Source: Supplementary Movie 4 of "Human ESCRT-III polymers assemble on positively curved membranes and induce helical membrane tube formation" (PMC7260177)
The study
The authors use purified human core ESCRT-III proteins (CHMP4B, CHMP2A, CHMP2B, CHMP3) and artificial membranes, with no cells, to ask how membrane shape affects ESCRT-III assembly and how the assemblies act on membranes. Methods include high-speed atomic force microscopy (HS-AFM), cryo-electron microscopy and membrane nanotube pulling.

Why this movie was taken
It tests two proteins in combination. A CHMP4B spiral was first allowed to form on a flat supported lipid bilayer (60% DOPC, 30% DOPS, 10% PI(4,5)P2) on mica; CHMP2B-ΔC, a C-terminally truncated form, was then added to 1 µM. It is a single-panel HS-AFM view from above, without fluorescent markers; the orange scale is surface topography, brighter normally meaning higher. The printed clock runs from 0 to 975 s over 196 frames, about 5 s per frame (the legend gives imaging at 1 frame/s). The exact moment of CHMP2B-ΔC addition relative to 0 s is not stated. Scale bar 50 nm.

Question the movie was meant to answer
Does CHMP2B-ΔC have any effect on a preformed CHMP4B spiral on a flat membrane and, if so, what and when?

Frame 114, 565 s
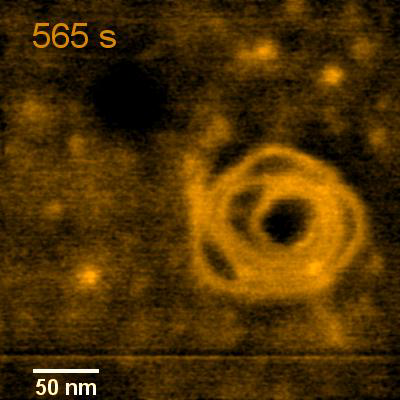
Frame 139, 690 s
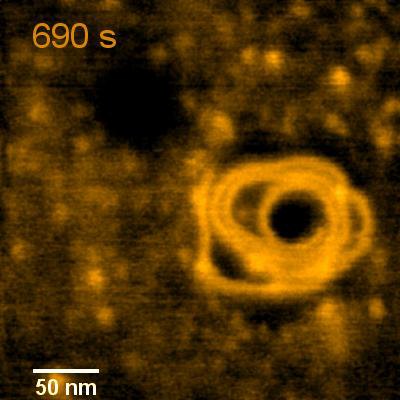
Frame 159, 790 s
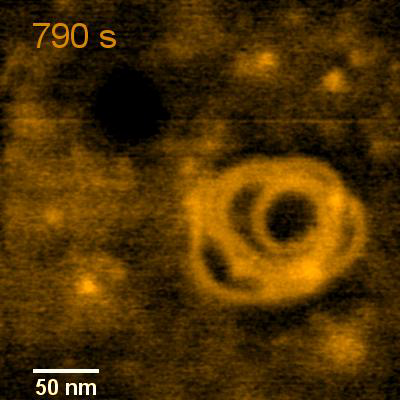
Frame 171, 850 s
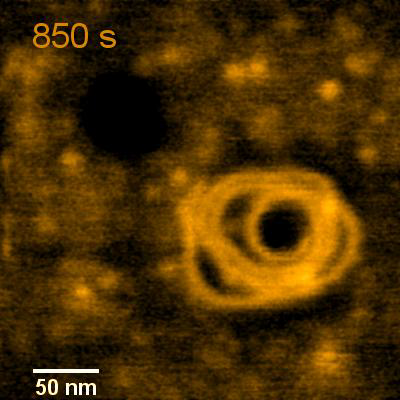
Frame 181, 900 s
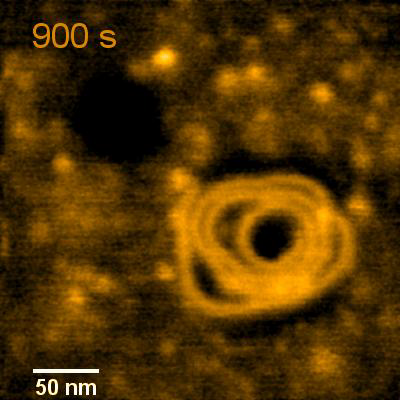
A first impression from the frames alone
Evenly spaced turns convert into bundles separated by lens-shaped voids. Frames show many turns at near-regular spacing up to about 145 s. From 535-555 s the same polymer is a few merged bands enclosing discrete voids: inner crescent, pocket by the splayed flank, loop opposite, and space under the rim peak. At 690-695 s imaging is sharp, yet only very fine grooves remain inside the bands, so the merging is not all blur. Inference: lateral contact is not simply lost. Turns pack more tightly in some places and part in others, as expected if CHMP2B-ΔC cross-links neighbouring CHMP4B strands side by side. Added protein that changes stiffness or preferred curvature, slow elastic relaxation, or tip work could give the same pattern.

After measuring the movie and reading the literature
One protein spiral packs tightly and gapes apart
In one filmed spiral of the human protein CHMP4B with CHMP2B present, the evenly wound turns squeeze together on some sides and part into gaps on others, a pattern the paper has largely plotted already and that resembles what related yeast proteins do.

The tests that would establish cause are missing: no CHMP4B-only movie of matched length, no label and no buffer control. What follows concerns one spiral, the only one filmed on a flat bilayer with CHMP2B-ΔC.

ESCRT-III polymers are thought to reshape membranes when partner subunits join a CHMP4 (yeast Snf7) spiral. The first reader saw even turns become bands enclosing lens-shaped voids and proposed cross-linking of neighbouring strands.

Uneven packing is real. From frames 86-94 to 137-143 the stack of turns narrows in the east (50 to 36 nm), south-east (45 to 36) and north (41 to 27), while west and south-west, where the voids lie, do not follow. East is 46-53 nm in all nine blocks before frame 99 and 35-44 in 13 of 14 after; up to 4 nm of added blur narrows none of those three sectors. Four strands remain resolvable in the west, so the turns probably still run through the narrower bands.

Several measurements go against the original account. The lower flank, named as a main site, narrows least and is unreliable. The first pocket is open by 270 s. Fewer visible ridges prove little, because 2-3 nm blur gives a similar loss and an isolated strand broadens from 5.5 to 11.2 nm, by tip wear or protein decoration. Ridge loss and the first eastern narrowing fall across an imaging disturbance at 490-525 s, when inner turns streak; tip force may have triggered them.

The CHMP4B-only movie is regular (11.5 nm, CV 0.14) but lasts 125 s against 975 s, so slow relaxation stays open. Other spirals show gaps in stills only.

Most of this is in the source paper. Supplementary Fig. 6 shows this movie at 900 s and plots spacings of 13.7 nm at deformations and 8.8 nm elsewhere, against 11.3 nm without CHMP2B. The reply to reviewers stresses large gaps and a larger core. The passages read do not discuss the tightening or name bundling. Supplementary Fig. 8A is too noisy to add to this.

The kind of event is known: yeast Vps24/Vps2 bundle Snf7, and HS-AFM shows spacing falling to about 6.5 nm with paired and unpaired turns together. Left as new is a time course in one human spiral without CHMP3. Cross-linking is plausible by analogy, but topography cannot locate CHMP2B, and altered stiffness or curvature preference would fit the wider core. A long CHMP4B-only recording at matched force is the missing test.

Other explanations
1. Changed stiffness or preferred curvature without cross-linking, 0.3. For: wider core in the paper (28.6 -> 40.6 nm) and here (24-27 nm at frames 95-101, 32-37 at 106-116); CHMP2B-ΔC rigidifies membranes. Against: does not alone explain closer packing; can act together with bundling.
2. Tip force or lost tracking as main cause, 0.2, more as trigger. For: step across frames 99-106 with blur and streaks. Against: first pocket open by 270 s; an earlier loss at 65 s left no lasting bands; other spirals after 15 min also show gaps, although how those were imaged before is not stated.
3. Blur or tip wear alone, under 0.1 for the whole effect, likely contributor to the merged look. For: isolated strands broaden (protein decoration would too). Against: added blur does not narrow bands.
4. Slow relaxation of CHMP4B alone, 0.15. For: Snf7 alone compacts on a soft support and bundles at high concentration. Against: only a 125 s regular movie.
5. Loss or breakage of a turn, 0.1. Not excluded at frames 99-106; west strand count argues against large loss. (Likelihoods overlap.)

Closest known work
Nearest: PMC9023468 (opened): yeast Snf7 spirals by HS-AFM; after Vps2/Vps24 inter-filament distance falls from about 14 to 6.5 nm, paired and unpaired turns coexist; mentions earlier dense disk-like spirals on mica with Vps2/Vps24. Same: tightening beside unpaired turns. Different: yeast, two partners, soft support, Snf7 alone also compacts there.
PMC7260177 (source, opened): plots both tight and wide spacings; does not name bundling of the flat spiral.
PMC6663469 (opened): Vps24/Vps2 induce laterally interacting Snf7 filaments by EM; Snf7 alone also bundles.
PMC8143795 (opened): names Vps24/Vps2 a lateral bundling unit and suggests CHMP2 isoforms may already form lateral interactions.
PMC7260168 (opened): bundled double-stranded filaments on helical tubes.
PMC8033747 (opened): CHMP2B-ΔC rigidifies membranes; no spiral bundling in passages read.
Mierzwa et al. 2017 known only as cited there; not opened.
Left as new: only the time course in one human CHMP4B spiral with CHMP2B-ΔC alone (no CHMP3).

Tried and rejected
Ridge counting as proof of bundling: 2-3 nm of blur gives a similar count. South-sector width: unstable under threshold and blur. Otsu footprint area: unstable in noisy frames. Outer-strand width: strand oblique to the ray, so an isolated inner strand was added. Per-frame CV: no clear trend. Core diameter before about frame 35: too noisy. One script failed and was rerun.

